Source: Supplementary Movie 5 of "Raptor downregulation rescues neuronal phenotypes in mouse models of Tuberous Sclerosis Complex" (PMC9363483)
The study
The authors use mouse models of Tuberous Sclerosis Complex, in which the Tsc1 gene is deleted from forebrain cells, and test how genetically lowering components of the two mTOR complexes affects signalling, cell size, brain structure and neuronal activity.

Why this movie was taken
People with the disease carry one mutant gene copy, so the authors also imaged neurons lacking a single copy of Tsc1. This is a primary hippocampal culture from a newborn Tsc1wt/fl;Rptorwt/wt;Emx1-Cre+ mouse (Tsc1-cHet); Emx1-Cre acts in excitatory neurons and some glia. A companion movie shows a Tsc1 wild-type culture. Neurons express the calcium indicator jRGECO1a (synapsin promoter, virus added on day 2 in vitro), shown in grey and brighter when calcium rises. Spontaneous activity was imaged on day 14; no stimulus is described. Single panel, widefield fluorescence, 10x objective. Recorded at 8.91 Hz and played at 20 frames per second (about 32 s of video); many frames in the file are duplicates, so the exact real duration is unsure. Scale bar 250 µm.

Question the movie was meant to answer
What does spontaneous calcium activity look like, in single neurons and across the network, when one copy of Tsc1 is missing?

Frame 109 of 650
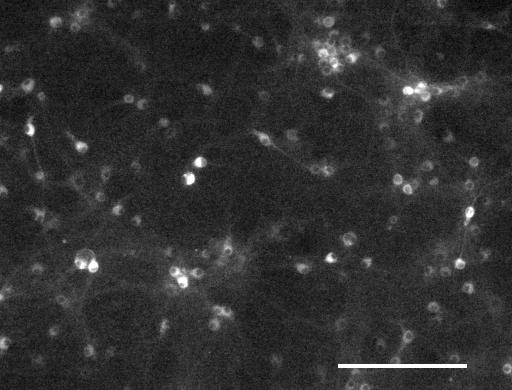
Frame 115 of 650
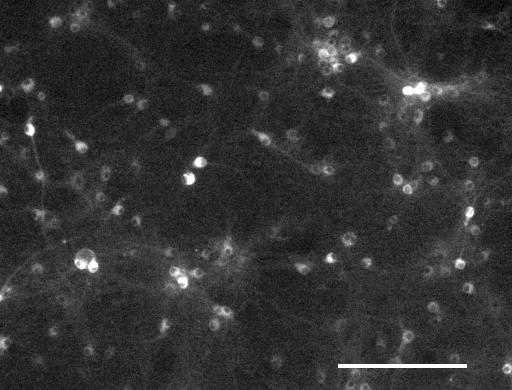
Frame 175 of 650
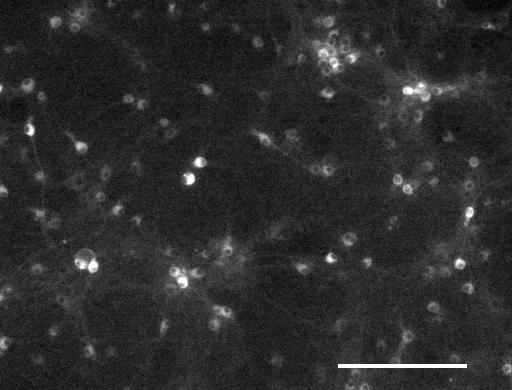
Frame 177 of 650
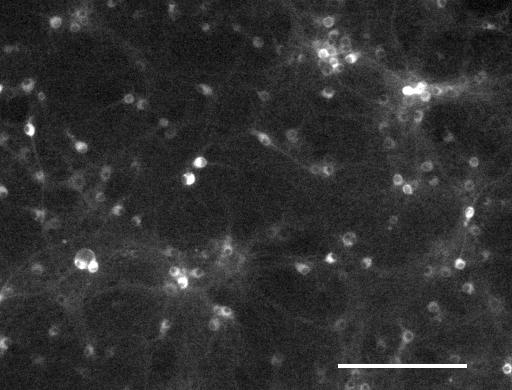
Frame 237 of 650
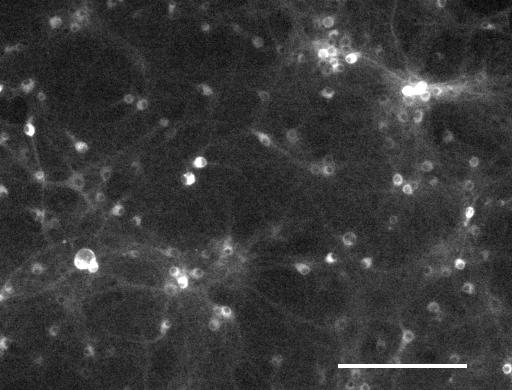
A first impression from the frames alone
One small neuron repeatedly fires just before network bursts. Seen: the notes record this cell flaring one or two recorded frames before four of seven bursts (109, 173, 233-235, 597) and shortly before a fifth (501 before 509). At 597 it fires while its usual partner in the large clump is silent, and the second near-complete burst follows. It also flares without a burst (21, 133, 385), so it is not sufficient. Known: early-firing 'leader' neurons are described in cultured networks. Inference: the cell may be intrinsically bursting, or may read out rising excitability earlier than others. It was selected after viewing the movie, so the lead needs a blind test.

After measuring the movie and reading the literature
One neuron flares before five of seven bursts
In one cultured network of neurons lacking a single Tsc1 copy, a small neuron brightened shortly before five of seven network-wide bursts, more than chance would give, but in 9 of its 11 flares at least one of two distant cells brightened too, so it is not shown to lead alone or to trigger anything.

Whether this cell causes bursts cannot be tested here: nothing was stimulated or silenced, its type is unknown, and each kept frame lasts 0.11 or 0.22 s, too long to order the cells. The test that could be run, whether it predicts bursts better than other small events, found no difference (5 of 10 against 3 of 10, p=0.65).

Cultured hippocampal neurons alternate quiet periods with bursts that recruit much of the dish. I measured the small lower-left cell against its surroundings and compared it with all 173 detected somata. It flares 11 times outside bursts, and a flare comes within four kept frames before 5 of 7 bursts, where about one is expected (p=0.0035). Allowing for having picked the best cell gives p=0.007, the smallest value this test permits. Background shifts, saturation and region size do not explain it. So the observation stands, for one cell in one movie.

Much weighs against a strong reading. Six of 11 flares have no burst within that window, and two bursts have no flare. A stricter list of five bursts with the shortest window loses the effect (p=0.30, or 0.082 corrected with weaker flares included). The event at 501 is counted as a precursor although it is nearly as wide as the burst at 177.

The cell is also seldom alone. A cell in the upper clump, about 730 um away, flares with it in 8 of 11 events, and one at the right edge, about 780 um away, in 7 of 11; only 217 and 597 involve neither (maps). Both coincidences exceed chance after correction (p=0.0036). The right-edge cell itself precedes 4 of 7 bursts, though its link to our cell weakens away from bursts (correlation 0.37). Before 597 two other cells had already risen. I therefore read it as one of three cells that often flare together, sometimes before a burst. That they are coupled is inferred; that they ignite bursts is untested.

It does not rise in bursts 111 and 177, when still elevated from its own flare, and little at 441.

None of four other movies gives a leader that survives correction, and one has a weak candidate, so nothing follows about genotype.

The source paper plots transients outside network events but, in the text and figures read, not who fires first. Burst-predictor and leader units are already described, nearest in PMC4673430 and, with a causal test, PMC11555060. This is a small further example.

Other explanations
1. Causal leader neuron, likelihood about 0.1. For: 5 of 7 bursts preceded, corrected p=0.007. Against: 6 of 11 flares without a burst, 2 of 7 bursts without a flare, partners in 9 of 11; no perturbation.

2. Sensitive or intrinsically bursting cell reading out rising excitability, likelihood about 0.17. For: flares without bursts; unshared at 217 and 597. Against: zero-lag locking to distant cells favours shared input over purely intrinsic bursting. No slow ramp was tested; not separable from the main account here.

3. Chance, selection and choice of burst list, likelihood about 0.12. For: seven bursts, one movie; strict lists with the shortest window give p=0.30 or a corrected 0.082; 501 is counted as precursor and not as burst. Against: maximum statistic over all cells p=0.007, p=0.004 on the five-burst list within 4 frames.

4. Optical artefact, likelihood about 0.01. Against: local background subtraction, three ROI sizes, unsaturated flares, visible soma and process.

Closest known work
Nearest: PMC4673430 (opened, passages). Burst-predictor channels active within 50 ms before network bursts, scored against their own firing rate, in rodent cortical arrays. Same: units firing before bursts beyond their rate. Differs: spikes, longer recordings, no images of the cells.

PMC11555060 (opened, passages): a leader neuron in rat cortical cultures, optogenetically driven; 4 of 290 stimulated sites triggered bursts. Same kind, with the causal test missing here.

PMC3704672 (opened): 'major burst leaders' fire earliest in bursts on arrays.

PMC3704913 (opened): bursts nucleate at specific sites by noise focusing, without leaders; a rival view.

PMC4177675 and PMC6235603 (opened, passages): modelled cliques of hub cells ignite bursts; the second also describes driver cells recruited late or not at all.

PMC7574213 (TSC2 human networks) seen only as a search hit, not opened.

Left as new: one example in a Tsc1-heterozygous hippocampal culture, with calcium images and two distant co-flaring cells. Not a new principle.

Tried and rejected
Raw image brightness as burst measure: offset shifts. Random-placement null: replaced by circular shift and a maximum over cells. Ordering the cell against partners by lag: peak at zero, unresolved. Extra prediction beyond other small events: none shown, p=0.65. Unshared flares alone: 1 of 7 bursts, p=0.10-0.19. Cruder burst list at 2 frames: not significant. Same scan in four other movies: no corrected leader. Frame duplication: untestable from alternate frames; successive kept frames all differ.

